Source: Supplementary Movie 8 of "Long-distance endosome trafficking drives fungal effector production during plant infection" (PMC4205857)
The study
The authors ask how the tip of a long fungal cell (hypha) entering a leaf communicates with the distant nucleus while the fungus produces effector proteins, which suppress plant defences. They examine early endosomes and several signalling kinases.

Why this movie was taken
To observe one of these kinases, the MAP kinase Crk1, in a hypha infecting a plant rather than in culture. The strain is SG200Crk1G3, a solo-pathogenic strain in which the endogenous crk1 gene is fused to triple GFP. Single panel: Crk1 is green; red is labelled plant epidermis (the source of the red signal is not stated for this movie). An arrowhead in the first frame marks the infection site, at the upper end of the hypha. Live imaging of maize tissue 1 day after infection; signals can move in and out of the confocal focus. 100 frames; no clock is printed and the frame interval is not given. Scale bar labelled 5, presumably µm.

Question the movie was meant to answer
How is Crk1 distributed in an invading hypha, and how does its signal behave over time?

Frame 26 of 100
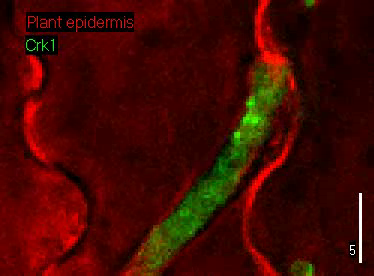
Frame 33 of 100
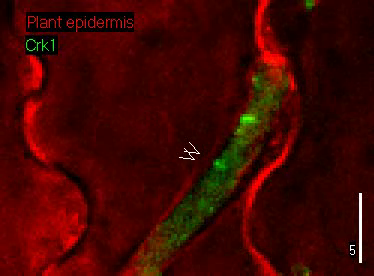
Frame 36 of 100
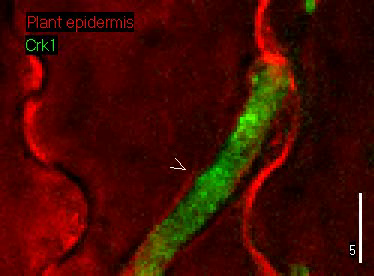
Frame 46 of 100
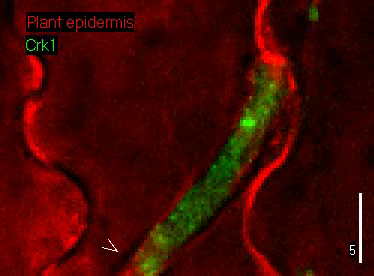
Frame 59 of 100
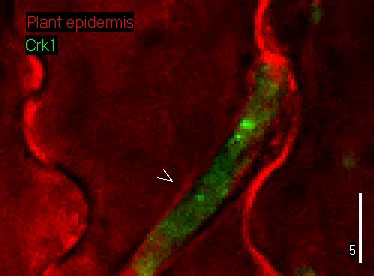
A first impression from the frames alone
One Crk1 accumulation lasts most of the movie and re-forms where an earlier one dispersed. Seen: a bright spot stays about 5 µm behind the site from about frame 24-26 to frame 100, while other spots pass, pause or leave. A middle accumulation occupied nearly the same region in frames 7-12 and broke up by frames 15-20. Known: early endosomes in cultured hyphae move both ways and pause, and dynein loads mainly at microtubule plus ends. Inference: this may be a local holding or turnaround site for Crk1 carriers set back from the tip, or Crk1 on a different, nearly immobile organelle. A long-lived cluster is not what a purely mobile endosome messenger would predict.

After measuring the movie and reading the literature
A parked Crk1 cluster near the infection site
In one fungal cell entering a maize leaf, a bright patch of the signalling protein Crk1 stays about 5 micrometres behind the entry point while smaller spots move nearby; what the patch is remains untested.

What this body is cannot be decided here: there is no organelle marker, no GFP-free control and no second hypha, and the one proxy test available came out against an endosome reading. What can be shown is narrower.

The MAP kinase Crk1 is presented in this paper as a passenger on early endosomes that could carry a signal from the invading tip to the nucleus. In Movie 8, in one hypha, one Crk1 body does not travel with them. Tracked from frame 25, a patch 4.4-5.4 µm behind the infection end stands above 1.8 times the hyphal median in 76 of 76 frames and is the brightest object in 75; the same tracker placed elsewhere manages 8-39. A weaker second site lies at 11-12 µm. The plant wall does not move, while the patch creeps about 1 µm away from the tip; the hypha itself shifts by a smaller amount.

An earlier accumulation at the same place drops to the level of the rest of the hypha in frames 14-21 (above the controls in 1 of 8 frames), but a faint broad signal remains. Loosening or movement in depth fits as well as dispersal and re-formation. Green appears rescaled in every frame to the brightest object, so growth, bleaching or refilling cannot be read.

It is not shown to be a special turnaround site. Two spots leave from beside it and one returns, but at least three reversals happen at 9, 11 and 14.5 µm, and subapical reversals and pauses are known for fungal endosomes.

I favour, at even odds, an immobile endocytic body: parked early endosomes or a late endosome/vacuole. For it: fixed Rab5a bodies in 2 of 2 plant hyphae analysed, and published static late endosomes in U. maydis. Against it: in Movie 7 one parked Rab5a endosome has Crk1 above background in 0 of 5 frames, while a retrograde endosome has it in all 13 frames scored; the parked line in Fig. 7a has only weak Crk1; neither Rab5a hypha has a lasting body at 4-5 µm. Autofluorescence, uneven cytoplasm or a tag aggregate remain possible. The persistence, about 25 s by inference, exceeds the 10 s the authors use to call an endosome non-motile, but other Crk1 spots in the same hypha move, so the messenger model stands.

The paper shows the body only in the movie; neither Fig. 7b nor Supp. Fig. 6a has a clear counterpart. The closest published case is Did2 on moving and static endosomes. What remains new is a static Crk1 signal in one hypha, a small and unexplained detail. Co-imaging with Rab5a and Rab7 in several hyphae, at constant scaling, would decide it.

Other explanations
1. Special holding or turnaround site (first reader), 0.12. For: 2 departures and 1 return beside it; spots dwell at about 6 µm. Against: at least 3 clear reversals at 9, 11 and 14.5 µm; subapical dynein loading and reversal along antipolar bundles are published; no sharp line at 5 µm in Fig. 7b, none visible in the small Supp. Fig. 6a image: 0 of 2 other Crk1 hyphae.
2. Autofluorescent granule or plant feature, 0.13. For: no GFP-free control; red slightly higher there (69 against 60 tipward, 45 rearward), though along a general tipward red gradient; parked Rab5a in Movie 7 lacks Crk1. Against: it drifts while the plant is still and changes shape.
3. Local cytoplasm, thickness or focus effect, 0.12. For: broad bright zone in frames 1-6 and 14-24; display scaling exaggerates contrast. Against: later compact, about 0.7 µm.
4. Another organelle, or a Crk1 aggregate caused by the triple-GFP tag, 0.13. Untested. The nucleus is excluded by position (about 22 µm behind the tip) and size.

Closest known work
Nearest: PMC5415202 (passages opened). In U. maydis hyphae Did2-GFP shuttles on early endosomes and also sits in static FM4-64-labelled spots read as late endosomes or vacuoles; Rab7 and Prc1 are mainly static. Same: one protein on moving endosomes and in static bodies of a hypha. Differs: culture, ESCRT protein. Left as new: a static Crk1 signal in one hypha on a plant, organelle unknown.
PMC4148197 (passages opened): pausing before dynein rebinding, subapical dynein loading, reversals; no Crk1 in the passages read.
PMC4895713 (passages opened): most peroxisomes and lipid droplets only diffuse; tipward drift without endosome transport, opposite to the drift here.
PMC4205857 (source, opened): Crk1 on moving endosomes.
Searches for Crk1 and for MAPKs on fungal endosomes returned no other Crk1 localisation paper.

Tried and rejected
Stage drift: rejected, red shift 0.00 px. Duplicate frames in Movie 8: none. Intensity growth or refill: unreadable because green appears scaled per frame. Whole-plane defocus in frames 14-21: unlikely. Unique turnaround site: not supported. Nucleus: excluded. Movie 6: its clusters come from the synthetic anchor. My earlier statements that Movie 7 could not test the idea and that 25 s is too short to matter were wrong and are corrected; the lower bound 1.8 is now 1.97 for frames 25-100. Limits of a check: one movie, noisy Crk1, at most five peaks listed per frame, so the retrograde endosome was scored in 13 of 22 frames. The 1.35 threshold in a check picks up passing traffic in Movie 2, so run length was used.

